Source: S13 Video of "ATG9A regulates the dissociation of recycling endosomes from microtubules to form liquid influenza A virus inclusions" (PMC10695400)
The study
The authors use cultured human lung epithelial cells (A549) to ask how influenza A virus infection affects endosomes carrying the host protein Rab11a, and whether the host protein ATG9A plays a part. They deplete ATG9A with siRNA and compare infected with mock-infected cells.

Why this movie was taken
It is the uninfected, non-depleted control of a four-condition live-imaging set (control or ATG9A siRNA, infected or mock-infected). A549 cells stably expressing low levels of wild-type GFP-Rab11a (shown in magenta; marks Rab11a endosomes) received non-targeting siRNA for 48 h and were then mock-infected (no virus) for 8 h. Microtubules are stained with the live dye SiR-Tubulin (green). Single view, both channels overlaid, spinning disk confocal, 2 s per frame for 10 min; the printed clock runs from 00:00 to 10:00 (min:s). Scale bar 10 µm.

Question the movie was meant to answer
In uninfected cells with normal ATG9A, what do Rab11a structures look like, how do they move, and how do they relate to microtubules over time?

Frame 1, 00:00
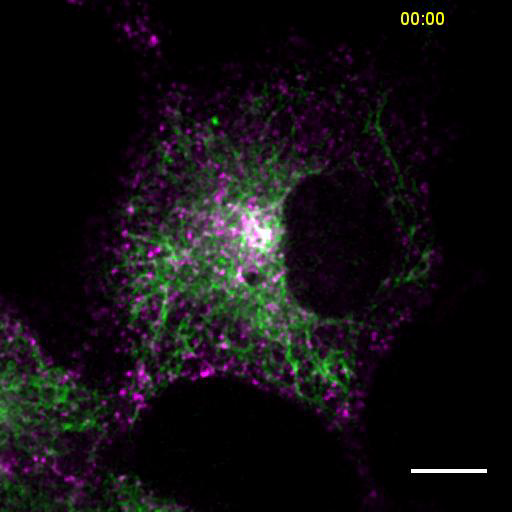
The recycling system in this uninfected A549 cell sorts internalised membrane and receptors and sends them back to the surface. Rab11a, a small GTPase on these endosomes, recruits effectors that in other work link them to dynein and kinesins for long runs on microtubules, and to myosin V for short steps on cortical actin. Influenza uses Rab11a endosomes to carry its genome segments. This control, with ATG9A intact and no virus, sets the baseline of endosome size, movement and microtubule contact against which infection and ATG9A loss can be judged.

The cell appears to have a typical resting arrangement. GFP-Rab11a is concentrated in one compact patch against the nucleus, where SiR-Tubulin is also brightest and microtubules seem to converge; this is probably the endocytic recycling compartment gathered around the centrosome, although no centrosome marker confirms it. Elsewhere Rab11a marks many small, mostly separate puncta reaching the cell margin, with a few brighter ones at the concave edge that may be larger endosomes or unresolved groups. Many puncta lie among microtubules, but the mesh is too dense near the nucleus for overlap to prove attachment. The outermost puncta lie where few microtubules are detected, so actin-based handling or tethering is possible there. Movement cannot be judged from one frame.

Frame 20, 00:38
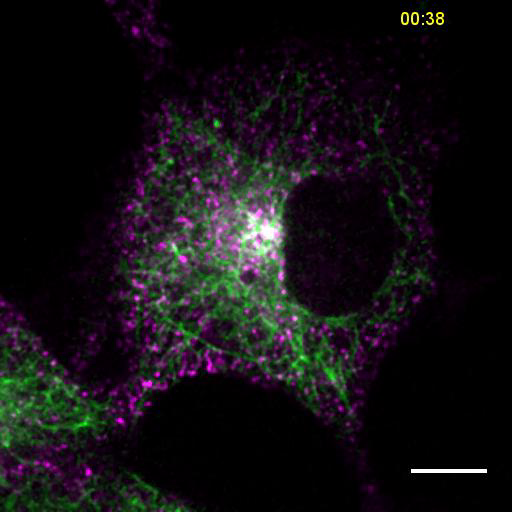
The recycling system is in steady turnover: its organisation holds while individual carriers redistribute. The Rab11a patch stays against the nucleus where microtubules converge, whereas the surrounding puncta are largely rearranged within about ten seconds, faster than the microtubules around them. Fast runs elsewhere exceed 1 µm/s (PMC9262236). With bright puncta about 1.4 µm apart and an image every 2 s, such a run would be confused with its neighbours, so only slow or pausing carriers can be followed here.

Some Rab11a structures are briefly larger. Near the patch, an elongated one is clear by 00:06, looks curved at 00:26 and is no longer distinct by 00:32. At the concave edge, one bright body separates into two touching pieces around 00:18, rejoins by 00:26, and by 00:38 has given way to smaller puncta and short upright elements. Endosomes may be splitting and merging, as Rab11A foci do in other A549 cells (PMC6946661); clustered vesicles shifting past each other could look the same.

The microtubules also rearrange, with a long filament crossing the lower cytoplasm by 00:38. Finer ones now show in the upper periphery, weakening my suggestion that puncta there lack microtubule access; growth, sliding or a focus shift could have revealed them.

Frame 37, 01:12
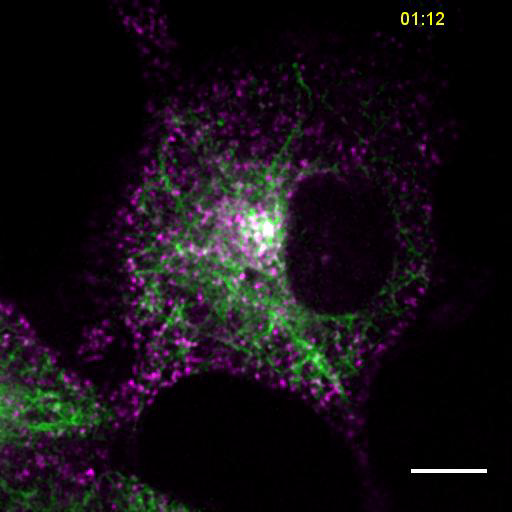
The recycling system stays dispersed and mobile around a stable hub. The Rab11a patch remains against the nucleus where microtubules converge, although its interior reshuffles, with small gaps that open and close. This fits continual exchange of carriers in a persistent compartment. Elsewhere Rab11a remains in small, mostly separate puncta, and the larger structures at the concave edge have given way to dots without any lasting enlargement.

Not every endosome is travelling, and one that waits makes short tubules. A bright punctum at the end of a short microtubule left of the patch holds its place in every frame from 00:38 to 00:58. At 00:40 it extends a thin Rab11a process, roughly 3 µm long, along that microtubule, is round again by 00:42, and extends another at 00:50 to 00:52 before it is lost by 01:00. A kinesin pulling on an anchored endosome would explain repeated extension and retraction, though no motor is marked.

The microtubule tracks change too. The long lower filament is lost by 00:50, and an array from the perinuclear region toward the upper margin becomes clear from about 00:56. It spans roughly 15 µm, too much for typical microtubule growth in that time, so existing filaments probably bent, slid or came into focus.

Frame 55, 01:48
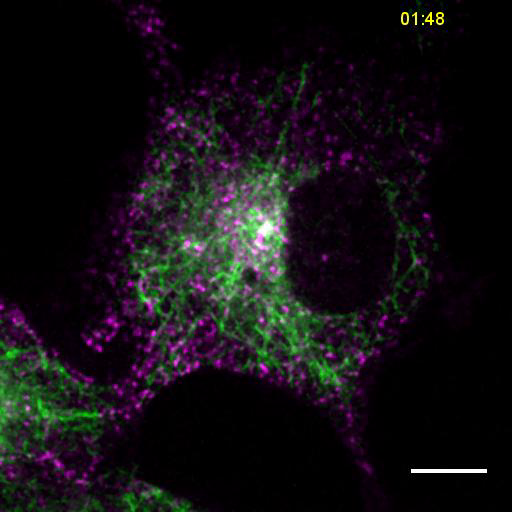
The recycling system keeps its layout while its carriers and tracks go on moving. The Rab11a patch stays against the nucleus, its brightest core reshaping but not moving away, and the surrounding endosomes remain small and mostly separate; none of the local groupings grows into a lasting enlarged structure.

The microtubule reaching the upper margin is kinked near its tip at 01:12 and almost straight by 01:24, then stays in place to 01:48. A bent filament has probably relaxed, or been pulled straight by motors or cortical contacts, which favours bending over new growth here. Filaments beyond the nucleus also become clearer from 01:42, though a focus change could do this.

Mobility varies between endosomes: one Rab11a punctum within the nuclear outline, probably just above or below the nucleus, keeps the same spot throughout, faint until about 01:24 and much brighter from 01:30, while most cytoplasmic puncta rearrange. It may be tethered or lack an engaged motor; its brightening could be a shift in focus. A small round void below the patch also persists, probably an unlabelled organelle excluding both markers.

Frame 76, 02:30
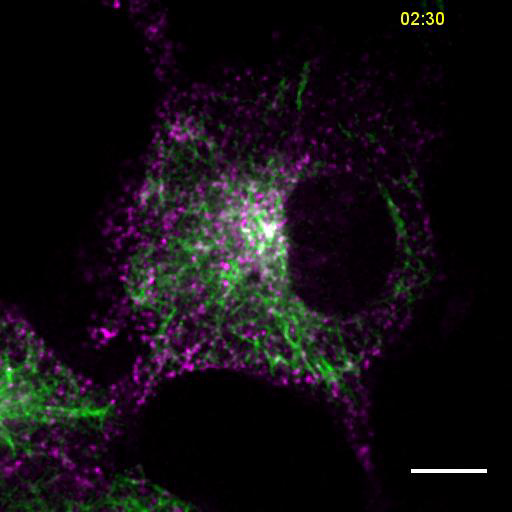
The recycling system keeps its hub while its outlying carriers regroup on a shifting track network. The Rab11a patch stays against the nucleus, and most endosomes remain small and separate. At the left margin near the neighbouring cell, a loose group of puncta draws into a compact, bright structure by about 02:16, still present at 02:30. Few microtubules are detected there, so actin-based capture or clustering is possible; the puncta may be crowded together rather than fused.

Beyond the nucleus, a looped, crossing microtubule mesh gives way by 02:16 to a straighter strand along the nuclear border, which still stands at 02:30, probably through sliding or bundling. The microtubule at the upper margin loses its inner stretch while its tip stays in place. Plus-end shrinkage would remove the tip first, and part of the inner stretch briefly returns at 02:16, so it probably dips out of focus.

The Rab11a punctum within the nuclear outline keeps its site through 02:30, dimmer between about 02:00 and 02:28 than before. An endosome that stays put for this long while its neighbours move is probably tethered, and its change in brightness fits a small drift through the focal plane.

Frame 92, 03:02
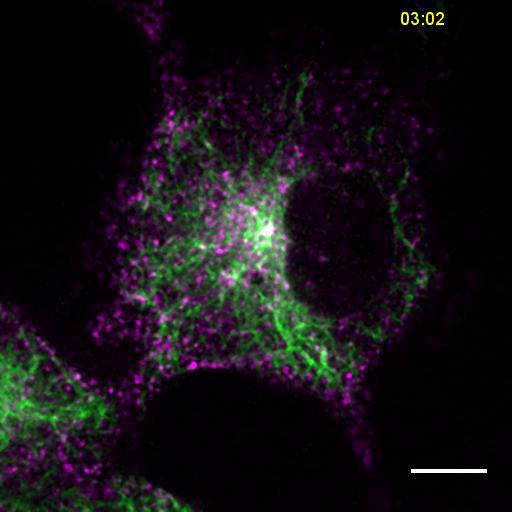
The recycling system releases a temporary gathering of carriers while its hub holds. The compact Rab11a group at the left margin is still bright at 02:36, loosens from about 02:40, and by 03:02 only separate puncta occupy that area. This favours crowding or brief capture over lasting fusion, although splitting of a larger endosome is possible. As that group opens, puncta line up along the concave edge into a row about 5 µm long from 02:44, still there at 03:02, so gathering at one margin accompanies release at another.

The brightest core beside the nucleus becomes more compact but stays in place with microtubules converging on it, which modestly strengthens the centrosome interpretation.

The upper-margin microtubule regains its inner stretch by 02:52 and reaches back toward the perinuclear region, supporting a focus dip rather than disassembly. Rab11a puncta lie beside it at 03:02, but a continuous run along it cannot be traced. The strand along the far nuclear border also bows and straightens while persisting, consistent with a flexible, mobile track.

The punctum within the nuclear outline brightens and stays at its site through 03:02, which supports tethering.

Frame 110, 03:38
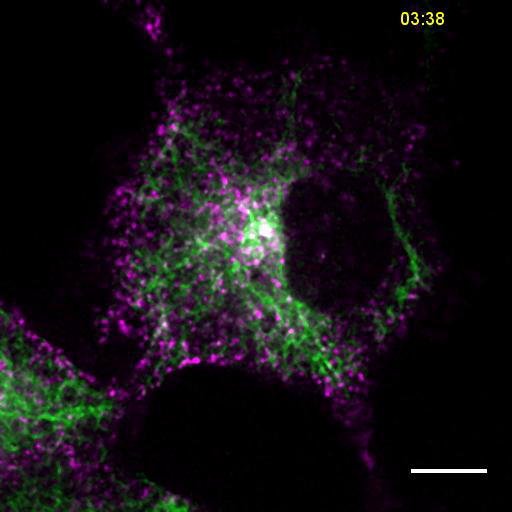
The recycling system stays in dynamic balance, with its hub fixed while nearby tracks gather on the far side of the nucleus. There, a thin, wavy microtubule strand becomes smoother by 03:26 and thicker by 03:38. Sliding and lateral bundling are probable, although a focus shift could add filaments to view. No comparable line of Rab11a puncta forms along it, so a stronger track does not by itself recruit carriers.

Beside the perinuclear patch, an elongated Rab11a structure curves by 03:08 and is no longer distinct at 03:14, fitting a short-lived tubule or touching vesicles. By contrast, a bright punctum stays within roughly 1.5 µm beside the round void from 03:08 to at least 03:32, probably paused there, although replacement by another cannot be excluded. The punctum within the nuclear outline also keeps its site, favouring tethering. Rab11a still lines the concave edge as changing dots and short streaks, with no lasting enlargement.

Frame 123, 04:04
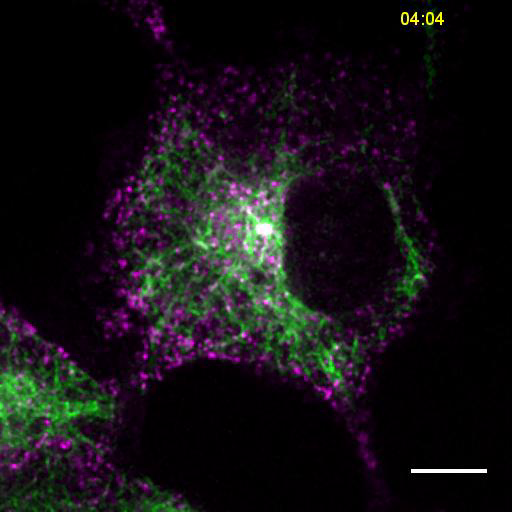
The recycling system keeps its hub while carriers and tracks rearrange around it. At 03:42 a straight spoke, carrying both SiR-Tubulin and GFP-Rab11a signal, runs outward from the bright perinuclear core, with an elongated Rab11a structure in line beyond it. By 03:46 that structure is no longer distinct, but the spoke stands out again then and at 03:52, with gaps between. This hints at carriers or tubules repeatedly using one microtubule at the hub, though overlap in this dense region does not prove attachment.

Left of the hub, longer microtubules fan toward the margin, clearest from 03:46 to 03:56 and less distinct by 04:04. Such brief clarity over so much of the array suggests bending or a focus change rather than assembly and loss.

Bright elongated Rab11a structures at the concave edge last to about 03:46 and loosen into dots by 03:54, but from 03:58 a thin Rab11a streak lines the same margin and is still there at 04:04. Carriers therefore gather at this edge again within seconds of dispersing, as dots or as a tubule along the cortex. The punctum within the nuclear outline fades from about 03:46 without moving; loss of focus is as likely as release.

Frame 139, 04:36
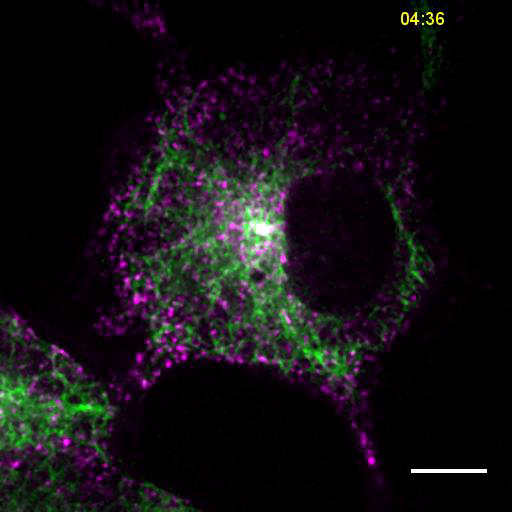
The recycling system holds its hub while carriers and tracks keep reorganising around it. A spoke stands out at the perinuclear core again at 04:10 but is lost by 04:16, while the core stays against the nucleus. Rab11a structures or microtubules thus line up there only for seconds, unless they move in and out of focus.

Microtubules running from beside the nucleus toward the narrow lower process separate into long, roughly parallel strands from 04:10 to 04:30, then blur by 04:36. At 04:36 an elongated Rab11a structure lies along one of them. It is probably a tubule or a stretched carrier on the track, but one view shows neither attachment nor direction. Left of the hub, a straight filament of about 7 µm becomes clear by 04:36, too abruptly for growth alone.

In the narrow lower process, where few microtubules are detected, a bright Rab11a punctum near the end is distinct from about 04:08 and keeps its place to 04:36, while signal above it strings out toward the cell body. Carriers may be held there by actin or simply crowded by the narrow cytoplasm. Elsewhere endosomes remain small and mostly separate.

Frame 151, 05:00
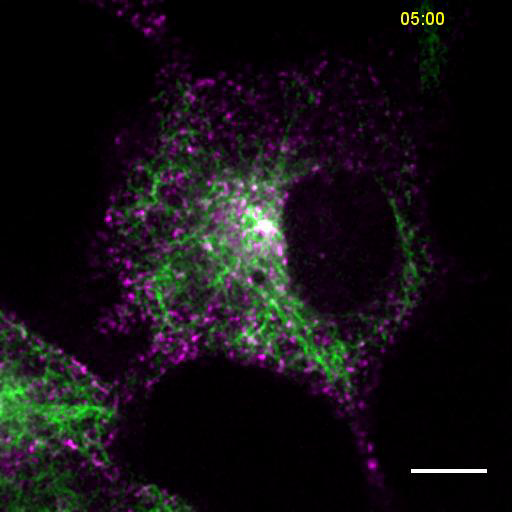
The recycling system keeps its hub in place while the tracks leading into the narrow lower process bend and realign. Beside the nucleus, the parallel microtubules become curved and crossing around 04:44, then straighten into long, roughly parallel strands by 04:56 to 05:00. Reforming so quickly along the same route fits filaments that buckle and slide, probably under motor forces, better than disassembly and regrowth, though focus may contribute. The elongated Rab11a structure lying along one strand is lost as they rearrange, so that contact was brief.

Left of the hub, the straight filament persists past 04:44, then fades to a shorter, kinked stretch; it may be bending out of focus or shortening.

In the process, the Rab11a punctum near the end dims around 04:46 but never disappears, and is compact and bright by 05:00. It can be followed from one frame to the next close to the same place, so this is retention rather than replacement, while the signal above it breaks into separate puncta. The punctum within the nuclear outline is bright at its old site from about 04:40, so its earlier fading was probably a focus change in a tethered endosome. Elsewhere endosomes remain small and mostly separate.

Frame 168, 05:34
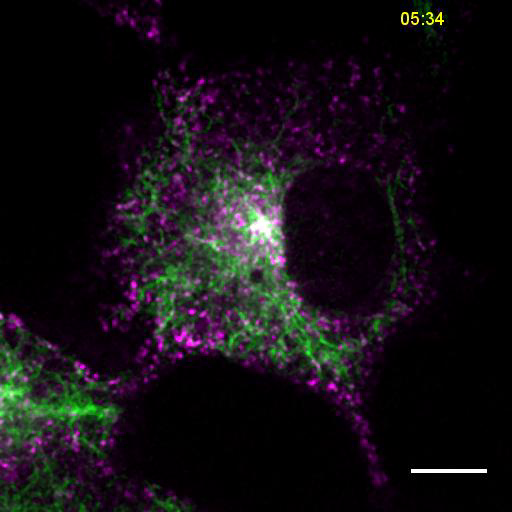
The recycling system holds its hub while carriers regroup at the cell's edges. The Rab11a-rich core stays against the nucleus but changes outline: a short arm projects from it at 05:06 to 05:12, and by 05:34 it is star-shaped, with fine SiR-Tubulin spokes around it. This adds modest support for a microtubule-organising centre there, with carriers or tubules gathered on its spokes.

At the concave edge, Rab11a puncta draw into a bright cluster by 05:28 that is still present at 05:34; individual dots remain visible within it, so crowding is more likely than fusion. In the narrow lower process, the compact punctum gives way to several puncta strung along its length, so that retention was temporary and carriers probably spread or were replaced.

Along the far nuclear border, the splayed microtubules give way to a thinner, smoothly curved strand by 05:28, and the parallel strands toward the lower process become shorter and more crossed by 05:34. Sliding and bending are probable, with focus contributing.

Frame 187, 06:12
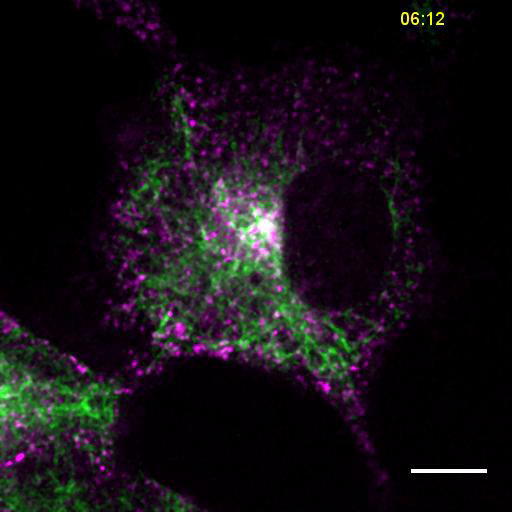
The recycling system keeps its hub while carriers gather and disperse around it. The Rab11a-rich core goes on changing outline: it is star-shaped at 05:40, still has arms at 05:54 to 05:58 but in other directions by 06:02, and is blunter at about 06:10 with separate puncta around it. The spokes therefore form and vanish within seconds, as expected if carriers or tubules gather only briefly on tracks at a stable centre.

At the concave edge, the Rab11a cluster loosens from 05:42 and is scattered by about 05:48. By 06:12 a compact bright structure and a row of puncta along the margin have formed there, so this region gathers carriers repeatedly without yet keeping an enlarged endosome. Cortical capture is possible, as is crowding.

Microtubules toward the lower process splay by 05:52, form long parallel strands at 06:00, then return to a crossed mesh by 06:06, again favouring sliding and bending, with focus contributing. A filament near the upper-left margin straightens by 05:46 and largely keeps its place to 06:12, so some tracks outlast the carrier groupings.

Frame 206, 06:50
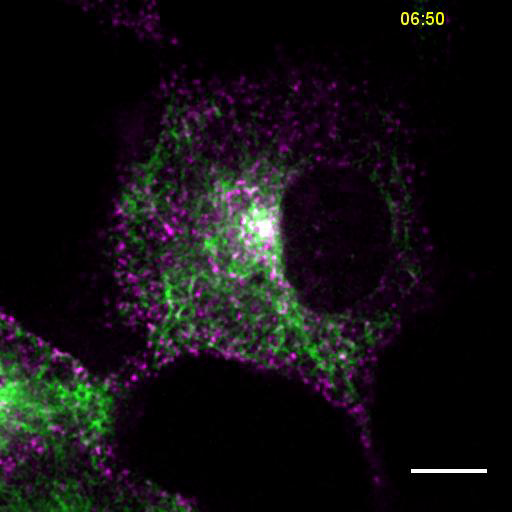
The recycling system keeps its hub while carriers at the edge disperse and tracks realign. At 06:24 a straight spoke, with both SiR-Tubulin and Rab11a signal, projects from the perinuclear core and is lost by 06:32, while the core stays against the nucleus. Spokes have now come and gone repeatedly at one fixed site, as expected of carriers or tubules briefly occupying microtubules at a stable organising centre.

At the concave edge, the compact Rab11a structure breaks up by 06:24, leaving mostly small dots along the margin by 06:50, so this gathering was also reversible.

Microtubules beside the nucleus form a long, roughly parallel bundle toward the lower process by 06:38, with an elongated Rab11a structure lying alongside, then return to a looped mesh by 06:50. Sliding and buckling remain likely. The far-border strand separates into thinner strands by 06:50, probably by unbundling. The upper-left filament breaks up from 06:24, through bending, disassembly or focus, so its persistence was limited.

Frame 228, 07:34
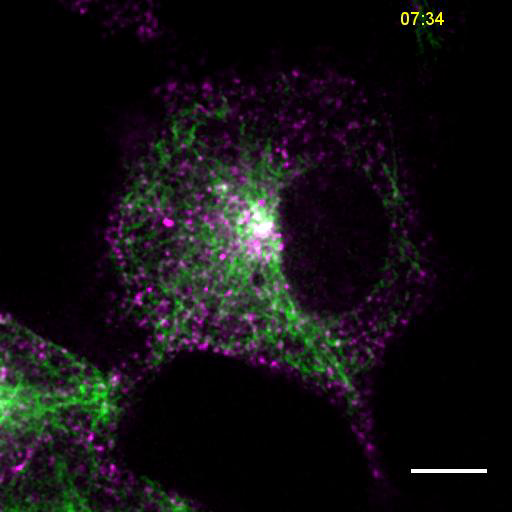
The recycling system keeps its hub while one larger carrier shuttles through the cytoplasm. A bright, elongated Rab11a structure left of the hub at 06:50 moves about 4.5 µm toward the upper-left margin by 07:06, at about 0.3 µm/s. From 07:10 to 07:18 it stretches back along the same line, and by 07:20 its bright part lies near the starting place. It is faint from 07:22 to 07:28, then bright there again by 07:32. The outward run and stretched return can be followed frame by frame, so this is probably one endosome reversing on one path. Kinesin and dynein pulling in opposition would explain it; in recycling tubules such a tug-of-war is proposed (PMC9081326). Loss of focus probably explains the faint spell, though replacement then is possible.

Microtubules between the nucleus and the lower process form long, roughly parallel strands by 07:20 to 07:26, then partly lose that order by 07:34, when one strand still reaches the base of the process. Sliding and buckling remain likely, with focus contributing. Rab11a still marks a punctum near the tip, consistent with retention. Along the far nuclear border, the strand thickens by 07:12 and is finer again by 07:26, suggesting reversible bundling. The concave edge keeps small, separate endosomes at 07:34.

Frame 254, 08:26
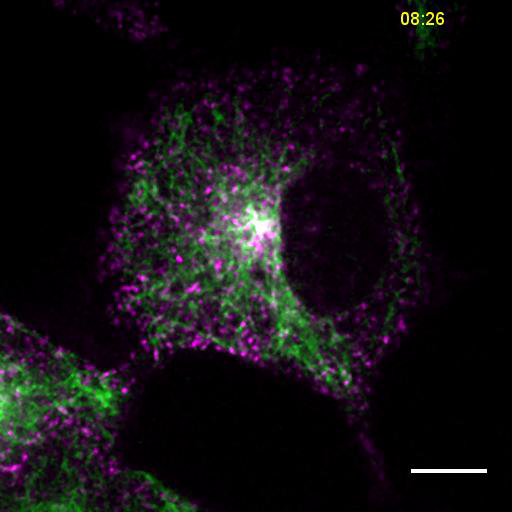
The recycling system now gives its clearest sign of outward delivery: a Rab11a carrier stretches into a tubule and travels from the mid-cytoplasm to the upper-left margin. The bright structure left of the hub moves off along the same line from about 07:34 and is drawn out by 07:42. By 07:52 a thin, beaded Rab11a line spans about 10 µm. Its rear then catches up, and by 08:06 a bright punctum sits near the margin. The bright signal covers about 9.5 µm at close to 0.3 µm/s without a break between frames, then creeps only another micrometre or so. One carrier pulled by kinesin and then held at the cortex would explain this better than separate vesicles, though material may break off along the line. SiR-Tubulin overlaps the line only in places, so the track is inferred. The punctum shrinks by 08:18; fusion, fragmentation or focus could do this.

The hub holds against the nucleus and is star-shaped again at 08:26. Long curved microtubules left of it appear at 08:00 and are lost by 08:08, fitting bending or focus. In the lower process, the punctum near the tip persists to about 08:16, then gives way to fainter, drawn-out signal, so retention there has ended or it left focus.

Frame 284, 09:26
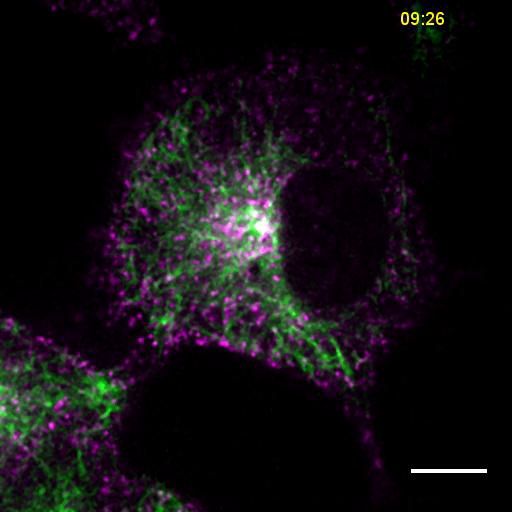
The recycling system returns to local, reversible traffic. A fainter, thin Rab11a line about 5 µm long flickers left of the hub at 08:46 to 08:48 but does not reach the margin, so tubules still form while a long outward excursion like that at 07:52 does not recur. The hub stays against the nucleus, but its star-shaped core contracts to a small bright spot by 09:26, with separate Rab11a structures and SiR-Tubulin strands around it. Carriers are probably rearranging around a stable organising centre, although focus also affects how compact it looks.

Left of the hub, a few larger, round Rab11a puncta stand out at 08:46 but not as a lasting set. At the concave edge, a short streak at 08:56 and a cluster at 09:06 give way to mostly small dots by 09:26, again favouring brief crowding over stable fusion.

Toward the lower process, a long microtubule strand appears along the nuclear border by 09:16, and thick, curved strands lie near the base by 09:26, probably through sliding and bundling. Within the process, the drawn-out Rab11a signal resolves again into discrete puncta, consistent with carriers returning or coming back into focus.

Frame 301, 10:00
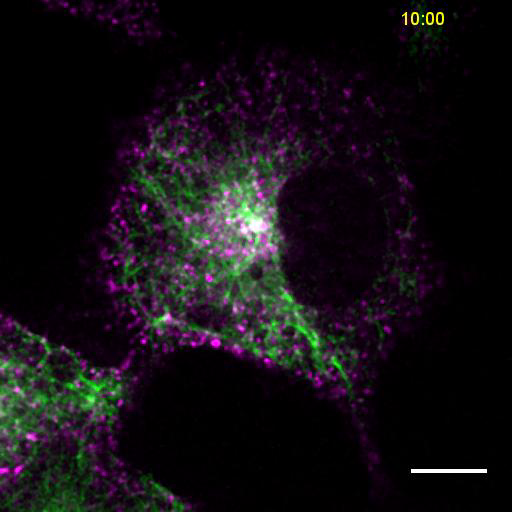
The recycling system ends with the same plan as it began, a hub that supplies or collects small carriers, inside a cell that has drawn in. The Rab11a-rich core remains against the nucleus amid converging microtubules; core and nucleus have shifted together by only about 1 µm in ten minutes. The concave edge has moved inward steadily by about 2 to 3.5 µm relative to the round void, and the margin beyond the nucleus has drawn in as well, so the cell is probably contracting or rounding. Endosomes stay mostly small and separate, the baseline for judging infection or ATG9A loss.

Microtubules toward the lower process draw into long, roughly parallel strands by 09:38 and still reach its base at 10:00, now thicker and wavier in places. Bundling with continued buckling is probable. Rab11a in the process remains sparse and faint, so this stronger track brings no visible surge of carriers.

At 09:34 to 09:36 a Rab11a streak lines the concave edge, then breaks into dots. At 10:00 a filament runs just inside that edge, with Rab11a puncta beside it, including one bright, round punctum. Microtubules may deliver carriers to this margin before cortical capture, but proximity alone does not show transfer.

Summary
Rab11a endosomes recycle internalised membrane to the surface; in other A549 cells they move mainly on microtubules, stall often, and stall less when actin is removed (PMC6946661). In this uninfected cell, the system keeps its layout while its parts turn over. From 00:00 to 10:00, a Rab11a-rich hub stays against the nucleus where microtubules converge, probably around the centrosome, and small, mostly separate endosomes fill the cytoplasm. The puncta pattern is largely renewed within about ten seconds, though some endosomes stay put: one left of the hub from 00:38 to 00:58, one beside the round void from 03:08 to 03:32, and one over or under the nucleus that keeps its site for minutes while its brightness varies, probably with focus. Carriers gather and disperse reversibly: a left-margin group compacts by 02:16 and loosens from 02:40, while concave-edge clusters form by 05:28 and 06:12 and break up by 05:48 and 06:24. Spokes carrying both markers come and go at the hub, as at 03:42 and 06:24. One larger carrier runs out and stretches back (06:50 to 07:20), then probably the same one stretches into a tubule and reaches the upper-left margin (07:34 to 08:06). Meanwhile microtubules bend, slide and probably bundle, although focus changes contribute, and the cell margin slowly draws in.

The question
The movie answers partly. Structure is clear: Rab11a marks a perinuclear hub and small, mostly separate puncta, with brief elongated or clustered forms and no lasting enlargement (00:00, 02:30, 04:36, 06:50, 10:00). Movement is partly answered: pauses, fast redistribution and slow directed runs are visible. The clearest carrier moves out about 4.5 µm, back, and then out about 9.5 µm, at close to 0.3 µm/s. Runs near 1 µm/s cannot be followed in this crowd at one image every 2 s, so the visible speeds are biased toward slow carriers. The relation to microtubules is suggestive: a waiting endosome extends a short tubule along a microtubule at 00:40, elongated structures lie along filaments at 04:36 and 06:38, and spokes overlap at 03:42 and 06:24. Crowding prevents proof of attachment, faint Rab11a signal seems to leak into the tubulin channel, and ATG9A's role needs the other three conditions.

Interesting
1. The cell's concave edge draws inward by about 2–3.5 µm relative to the round void between 00:00 and 10:00, while Rab11a puncta keep lining it. Recycling might serve membrane turnover or adhesion release during retraction. The movement is fairly certain, its link to Rab11a weak. Image Rab11a with integrin and membrane markers, then inhibit Rab11a or myosin II.

2. A Rab11a carrier shuttles on one line, reversing between 07:06 and 07:20, then draws out a thin line about 10 µm long at 07:52 and rests near the margin by 08:06. Opposing kinesin and dynein, then cortical capture, would fit; replacement by another carrier while it was faint, 07:22 to 07:28, is the main alternative. Confidence in the path is good, in the motors low. Faster volumetric imaging with labelled transferrin and depletion of kinesin or dynein would test this.

3. Rab11a groups form and disperse without virus, including at the left margin where few microtubules are detected (02:16 to 03:02). Actin or myosin V may capture carriers briefly. The reversible grouping is fairly secure, the mechanism a guess. Use LifeAct, myosin V inhibition and super-resolution imaging to separate clustering from fusion.

